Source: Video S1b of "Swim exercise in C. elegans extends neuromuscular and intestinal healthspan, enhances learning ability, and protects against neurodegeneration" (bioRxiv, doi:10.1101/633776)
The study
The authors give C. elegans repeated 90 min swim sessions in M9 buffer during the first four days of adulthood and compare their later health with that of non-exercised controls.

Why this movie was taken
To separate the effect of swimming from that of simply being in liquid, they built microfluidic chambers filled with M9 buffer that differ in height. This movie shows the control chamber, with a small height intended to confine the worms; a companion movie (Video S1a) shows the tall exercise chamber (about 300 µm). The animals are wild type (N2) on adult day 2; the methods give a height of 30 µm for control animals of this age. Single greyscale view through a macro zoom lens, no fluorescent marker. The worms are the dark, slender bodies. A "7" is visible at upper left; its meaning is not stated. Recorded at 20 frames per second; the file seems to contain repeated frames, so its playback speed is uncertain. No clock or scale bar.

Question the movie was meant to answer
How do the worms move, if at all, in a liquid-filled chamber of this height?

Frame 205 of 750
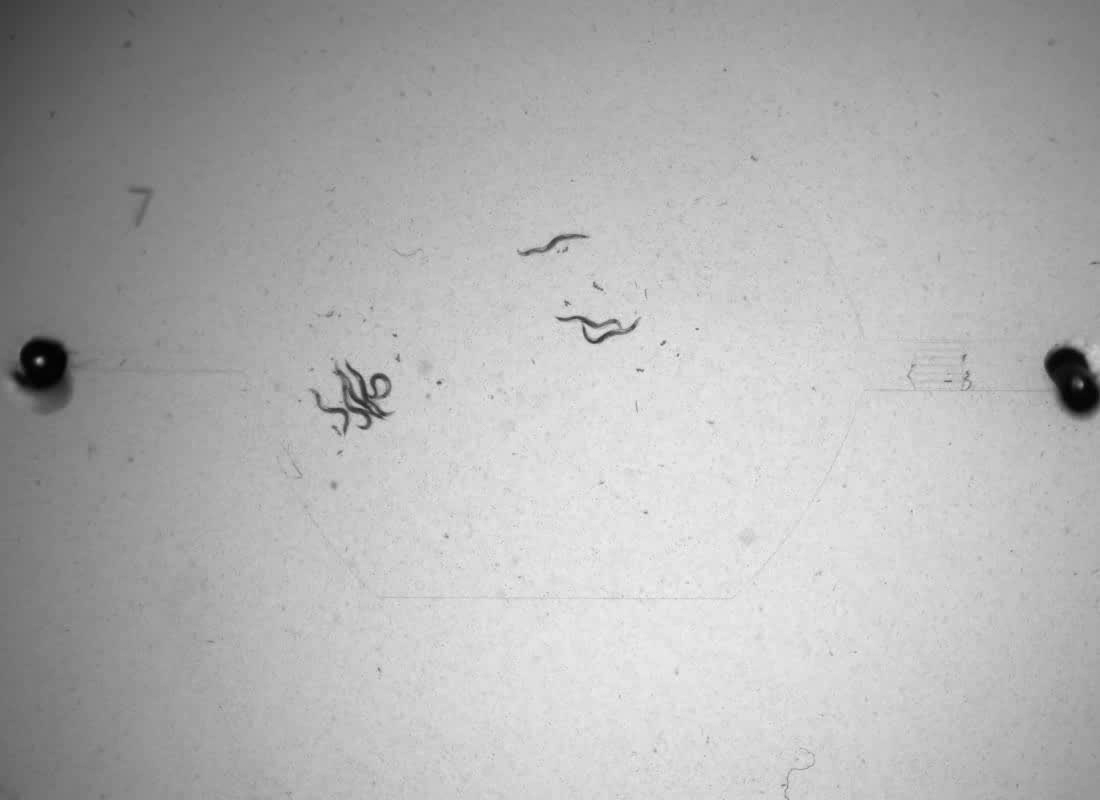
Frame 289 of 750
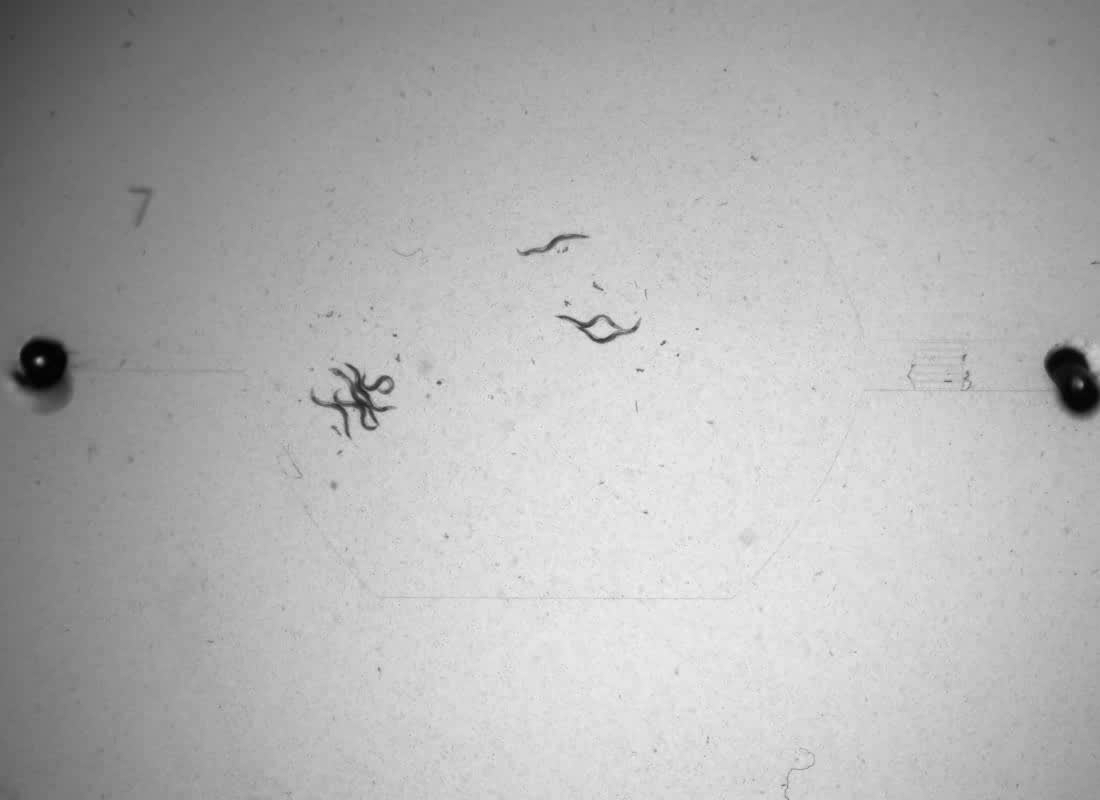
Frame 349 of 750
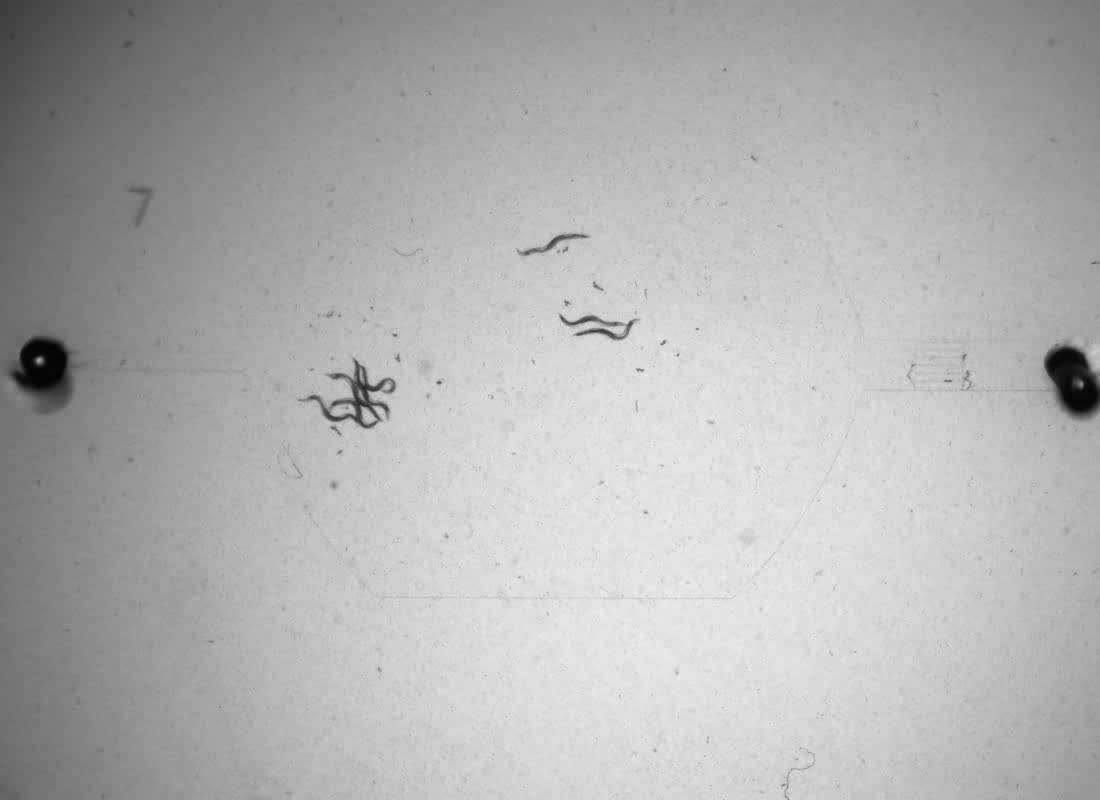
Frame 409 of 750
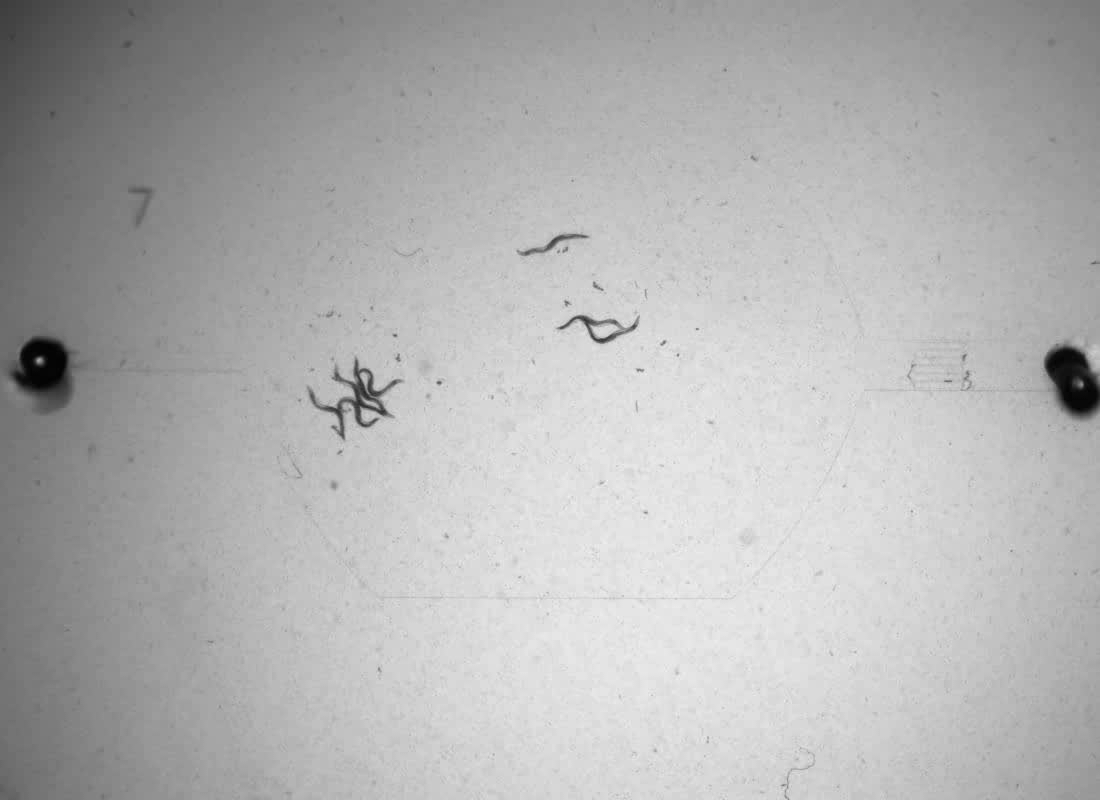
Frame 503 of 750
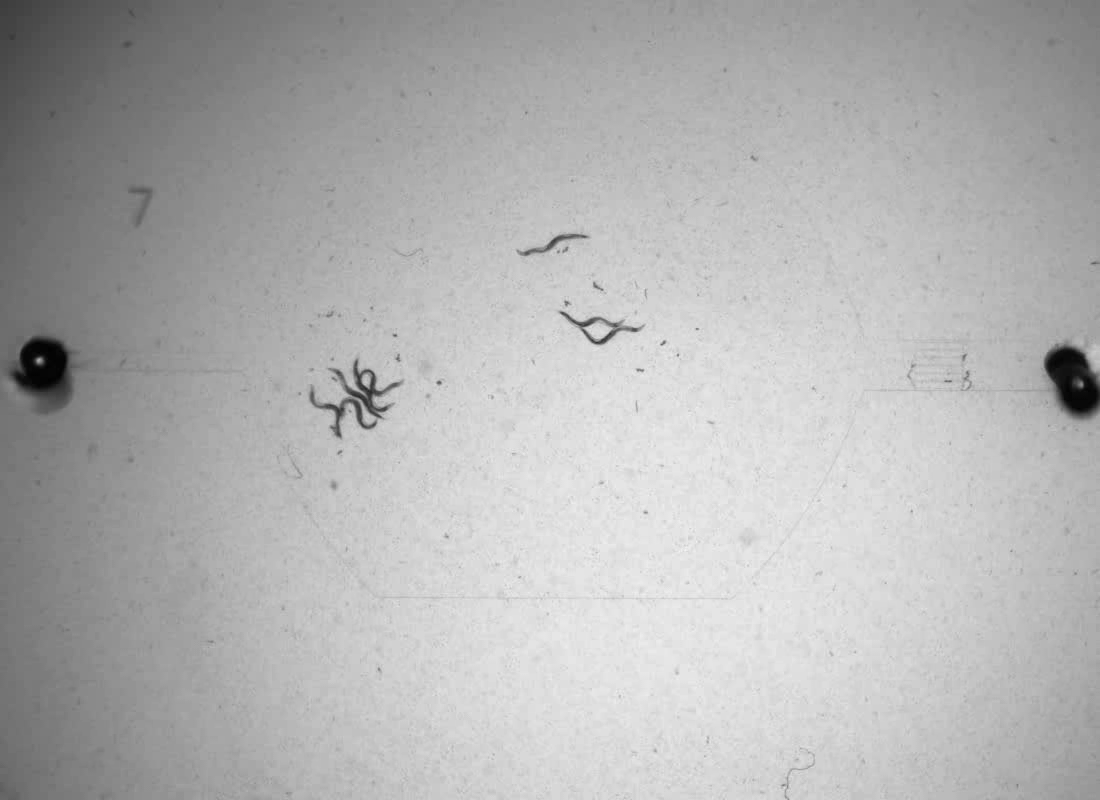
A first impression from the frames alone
Worms appear to cross over one another in a gap meant to be thinner than one worm. Seen: around frames 278-364 several bodies in the group appear to cross as a grid, and the hooked worm closes into a near-complete loop and later opens again. Established: a day-2 adult is normally clearly thicker than 30 µm, so one animal should already be squeezed and two stacked bodies should hardly fit. Inference: either the real gap is taller than nominal (roof bulging, poor bonding, a different chamber height), the bodies flatten a great deal, or they only abut and look crossed at this magnification. If they do stack, the load may differ between crowded and isolated worms, and stated chamber height would be a poor measure of restriction. This also bears on the slow rhythm, which the notes attribute mainly to wall friction.

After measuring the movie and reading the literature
Confined worms: apparent crossing is probably just touching
In one group of five worms in a very shallow chamber, bodies that look crossed like a grid are better explained as two worms pressing together and bending apart, although slight overlap cannot be ruled out at this magnification.

Do worms climb over one another in a chamber said to be 30 µm high? The movie has no depth information, so this cannot be measured directly, and the darkness and area of the group do not decide it. What follows rests on the path of the bodies through time, for one node in one group of five worms.

The appearance is real: at about frames 277-363 the bodies look like a grid, and a hooked worm closes into a near-loop and reopens. In the loop, the head only lies against the neck. In the tall chamber one worm does cross itself, with both ends emerging.

The grid is better read as contact. Its strands can be told apart before (113-137, 209-217) and after (473-489), in the same order. A worm might have crossed and returned, so the ends were followed through the onset: the node forms by 255-275, before the ends of the two worms meet at about 279-345. Reading the node as touching gives lengths of 67, 79 and 77 px at frame 353, near the 68, 77 and 78 px at frame 503, where the worms are distinct. Crossing gives 66, 91 and 70. Touching was the more even reading in all five frames traced, three of them inside the reader's window.

Several measurements speak the other way or are neutral. Touching asks one worm to bend more sharply, for example 71 against 38 degrees at frame 333. The darkest grid pixels fall between simulated touching and stacking, and maximum density is highest in the grid window. Area falls slightly there, but simulation shows that this cannot separate the two. Partial overlap of flanks or tips thus remains possible.

The worms look no wider than in the tall chamber (4.5-4.9 against 4.6 px), at apparently the same scale, though they attenuate less and appear longer. Blur is comparable with body width. This hints at a gap nearer one body diameter, perhaps under a lifted roof; neither gap nor roof was measured.

The paper gives nominal heights and reports confinement and crawling. Its text passages, Figure 2, video legends and both tables do not discuss crossings. The confusion of crossing with touching worms, and its resolution over time, is known from tracking on agar (PMC12360645). Verdict: the proposed crossing is not supported; most likely an illusion of low magnification.

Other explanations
1. Full-body stacking at the node in a gap taller than nominal: about 5%. For: dark pixels, gentler bends of C, small drop in area. Against: lengths (D about 9-14 px longer than its reference in frames 1, 293, 333, 353 and 597), end tracking.
2. Partial riding-up of flanks or thin tips: about 10-15%. For: intermediate darkness; tips merge at frames 161-201 and 377-409. Against: nothing direct. Not resolvable here.
3. Strong flattening to 30 µm: not seen. Area/length 4.9 px (one isolated worm) and 4.45 (one pair) against 4.6 in S1a, at apparently equal scale; an adult of about 60 µm squeezed to 30 µm should look about 1.6 times wider (inference). Against this reading: the worms in S1b have lower attenuation per length (2.2 vs 2.46) and longer skeletons (80 vs 70 px), and blur is comparable with width.
4. File artefact: a larger step every sixth decoded frame does not create a grid.

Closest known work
Nearest opened: PMC12360645 (passages read): C. elegans tracking on agar, where crossing and parallel touching worms are hard to tell apart and adjacent frames help. Same: the ambiguity and its resolution by time. Differs: open agar. Left as new: only that this particular node in this movie reads as contact.
Source preprint 10.1101/633776 (passages read): same movie, confinement reported, crossing not discussed.
PMC6834590 (passages read): chamber height (90 vs 55 µm) and compression change quiescence; nothing on crossing.
PMC5385602 (opened): no match for microfluidics or confinement.
PMC6274506, PMC6955689 (not opened; search text only): PDMS bulging and roof collapse.
Lebois et al., Biophys J 2012 (reference 27 in the preprint): not found by search, not read.

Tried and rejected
Node darkness: indecisive. Projected area: constant within 1.1%, first taken as evidence against stacking, withdrawn after simulation showed it cannot separate touching from crossing. Worm count from integrated optical density: about 6.4 against five traced, not trusted. Order before and after alone: insufficient, so ends were followed through the onset. Contacts at 25-89 and 489-681: read as touching by eye, not by length test except frames 1 and 597. The separate pair was only viewed in 16 frames, not tested.

